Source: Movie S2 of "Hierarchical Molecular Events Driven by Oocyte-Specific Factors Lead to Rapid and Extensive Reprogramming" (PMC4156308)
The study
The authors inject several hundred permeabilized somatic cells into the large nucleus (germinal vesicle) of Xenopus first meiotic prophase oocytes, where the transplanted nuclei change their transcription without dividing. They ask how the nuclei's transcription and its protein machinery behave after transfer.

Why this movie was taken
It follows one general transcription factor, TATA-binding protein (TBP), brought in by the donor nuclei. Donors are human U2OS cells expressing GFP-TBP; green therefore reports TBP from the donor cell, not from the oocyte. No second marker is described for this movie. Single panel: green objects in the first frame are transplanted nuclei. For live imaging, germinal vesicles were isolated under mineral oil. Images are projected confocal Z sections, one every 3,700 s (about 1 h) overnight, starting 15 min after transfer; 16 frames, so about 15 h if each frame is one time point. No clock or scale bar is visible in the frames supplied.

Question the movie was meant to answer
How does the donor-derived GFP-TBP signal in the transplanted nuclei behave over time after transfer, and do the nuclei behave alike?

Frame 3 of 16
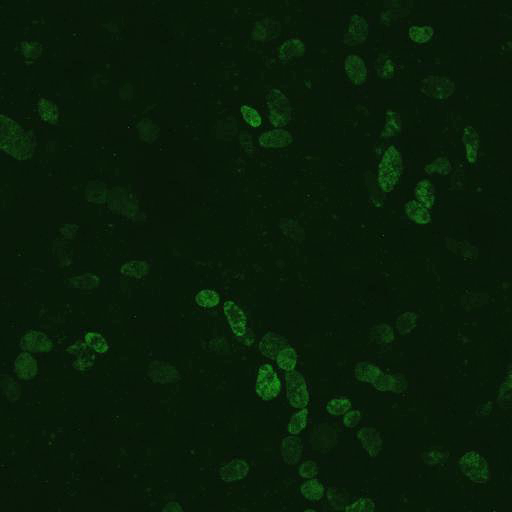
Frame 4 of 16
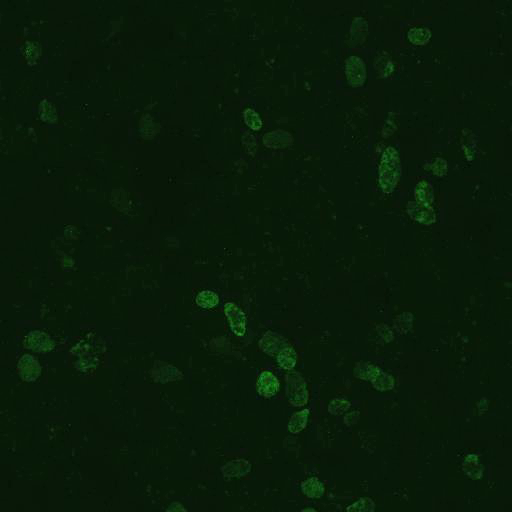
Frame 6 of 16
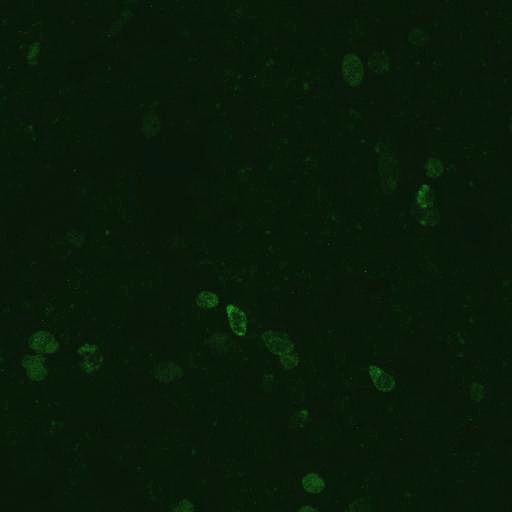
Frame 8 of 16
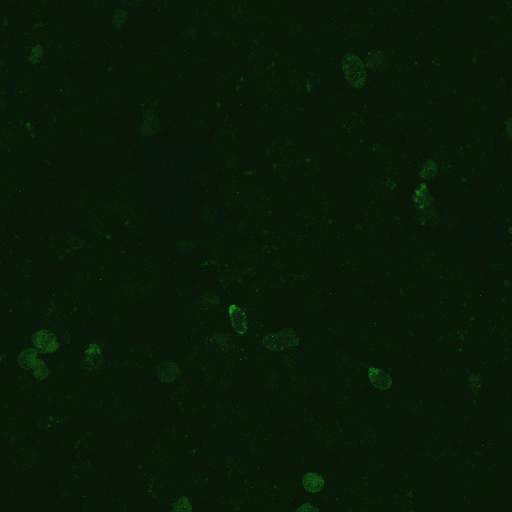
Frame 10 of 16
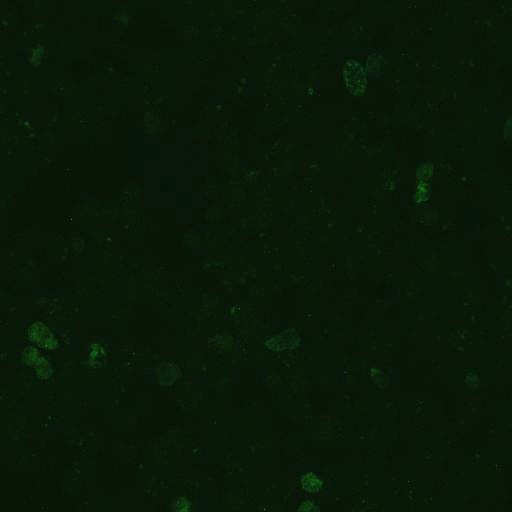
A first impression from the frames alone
Donor TBP empties directionally across single nuclei, from body to a terminal cap, in more nuclei than the two first noted. Seen: the elongated nucleus keeps rim and mottling, then by frame 9 only the cap at one tip is left. The teardrop nucleus dims through its body while its cap stays bright. A third nucleus at the lower edge of the close-up also shrinks to a bright end in frames 4-6, over about 1-2 h instead of several. Known: free TBP would cross a nucleus in seconds and binds chromatin for minutes at most, so a pole-to-pole difference lasting hours cannot come from diffusion or unbinding alone. Inference: an advancing boundary of chromatin remodelling, or one-sided envelope opening, may convert chromatin domain by domain, with the cap as the last donor-state chromatin. Clumped TBP or an overlapping small nucleus is the simpler rival.

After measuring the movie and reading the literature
Donor protein lingers at one nuclear end
In 3 of 29 fading objects followed in one movie, the last donor TBP sits as a bright patch at one end for about an hour longer than the rest; two of the three patches lie where nuclei overlapped or touched, and no moving front is seen in the two best-resolved cases.

What would decide the matter is missing: this movie has no DNA marker, no unprojected stack and no bleaching test. The cause of the caps is therefore untested. What can be checked is whether they exist, how common they are and whether anything advances.

They exist, and are few. Of 29 fading objects followed automatically, 6 later had one end more than three times brighter than the other; on inspection 3 are caps, one is a probable overlap and two are not caps. The fourth nucleus named by the first reader, in the central cluster, leaves no cap. In the elongated nucleus at frame 9 the cap is 51 grey levels above background against 4 in the middle and 6 at the far pole; in the teardrop the values are 47, 8 and 9; in the lower nucleus at frame 6 they are 33, 7 and 1.

A front should empty the far pole first. In the elongated nucleus the far pole is brighter than the middle until frame 8 and then both collapse; in the teardrop they fade side by side. The lower nucleus goes the other way: its far pole is lost before its middle. Some other fading objects also lose signal in a graded way inside fixed masks, but movement and shrinkage do the same. Hourly frames cannot exclude a quick front there.

Crowding is the simplest lead in two of three. The teardrop began as a heap of nuclei and its cap is their overlap zone. The lower cap lies where it touched a neighbour. The elongated nucleus is the exception: no second nucleus is resolved at the cap, which brightens before it is lost and keeps 61% over a step in which the body keeps about 30%. A clump, a compact end or an unseen fragment would fit; leaving the stack is less likely because its outline holds until frame 8. Compression spoils the outlines but did not freeze the caps.

In Movie S1 one-sided donor polymerase usually shares its side with oocyte H2B, so it often reports chromatin shape; bleed may exaggerate this, and 8 discordant frames were not viewed singly. The enlarged Fig 3B also has a crescent nucleus with similar shape in both colours.

TBP's short residence in living mouse cells (88 s) argues for something unusual at the cap, but as much for a clump or separate body as for a front.

The source reports whole-nucleus loss only, and Fig S3B is too small to show caps. I found no report elsewhere. What is left as new is a minor, unexplained lag at one end, best supported in a single nucleus.

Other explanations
1. Slow or immobile local pool in one ordinary nucleus (compact or damaged chromatin, aggregate): part of the best family and the likeliest for the elongated nucleus (about 45% for that one). For: local brightening, delayed loss. Against: nothing measured; untested without FRAP and DNA.
2. Single-nucleus tilt or movement out of the stack: about 15%. For: the cluster nucleus shrinks in outline (766, 547, 309, 32 px, frames 3-6); abrupt losses. Against: the elongated outline stays near 35 px long through frame 8; a dim neighbour persists through frame 11, so no global focus shift.
3. Advancing chromatin conversion: about 6%. For: cap is last; lower nucleus and graded losses in some fixed masks. Against: no order in 2 of 3 caps; fixed-mask gradients are confounded by motion.
4. One-sided envelope opening: about 4%. For: sudden body loss in frames 8-9. Against: an opening alone cannot hold freely moving TBP in a cap for an hour (inference); no envelope marker.
5. Compression or display as the sole cause: about 5%. For: block edges and dark floor. Against: caps are refreshed each frame and far above background.

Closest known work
Nearest: PMC4156308 (source, opened): same movie, whole-nucleus TBP loss. New beyond it: only the late end-caps in 3 of 29 fading objects, cause unknown.
PMC3538669 (opened, passages): donor H3.2/H3.3-cherry loss averaged over 40 nuclei per condition and FRAP of oocyte H3.3 and HP1alpha on transplanted chromatin; same system, no polarity in passages read.
PMC4114836 (opened, passages): live B4/H2B uptake, and TBP2 uptake, faster in mitotic than interphase donors; differences between nuclei, not within one.
PMC6037474 (opened, passages): Halo-TBP residence about 88 s in living interphase mouse ES cells; supports the point that ordinary unbinding is much faster than hours, in another context.
PMC2877800 (opened, passages): transplantation method; no caps in passages read.
Searches gave no title or opening on polar loss of a donor factor; open papers' titles and abstracts only.

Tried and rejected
Travelling front: not seen in 2 of 3 caps; not excluded in the lower nucleus at hourly sampling. Fourth named nucleus (cluster): no cap remains. Stale compression blocks: rejected. Global drift or focus: drift small, dim neighbour persists. General polarity of loss: over 35 object-steps the median end-to-end difference is 0.15, above 0.25 in 4. My moving-mask test jumps to neighbours in some frames (for example round nucleus frames 9-10), and those rows were ignored. Early sums for teardrop and lower nucleus mix neighbours and were not used.

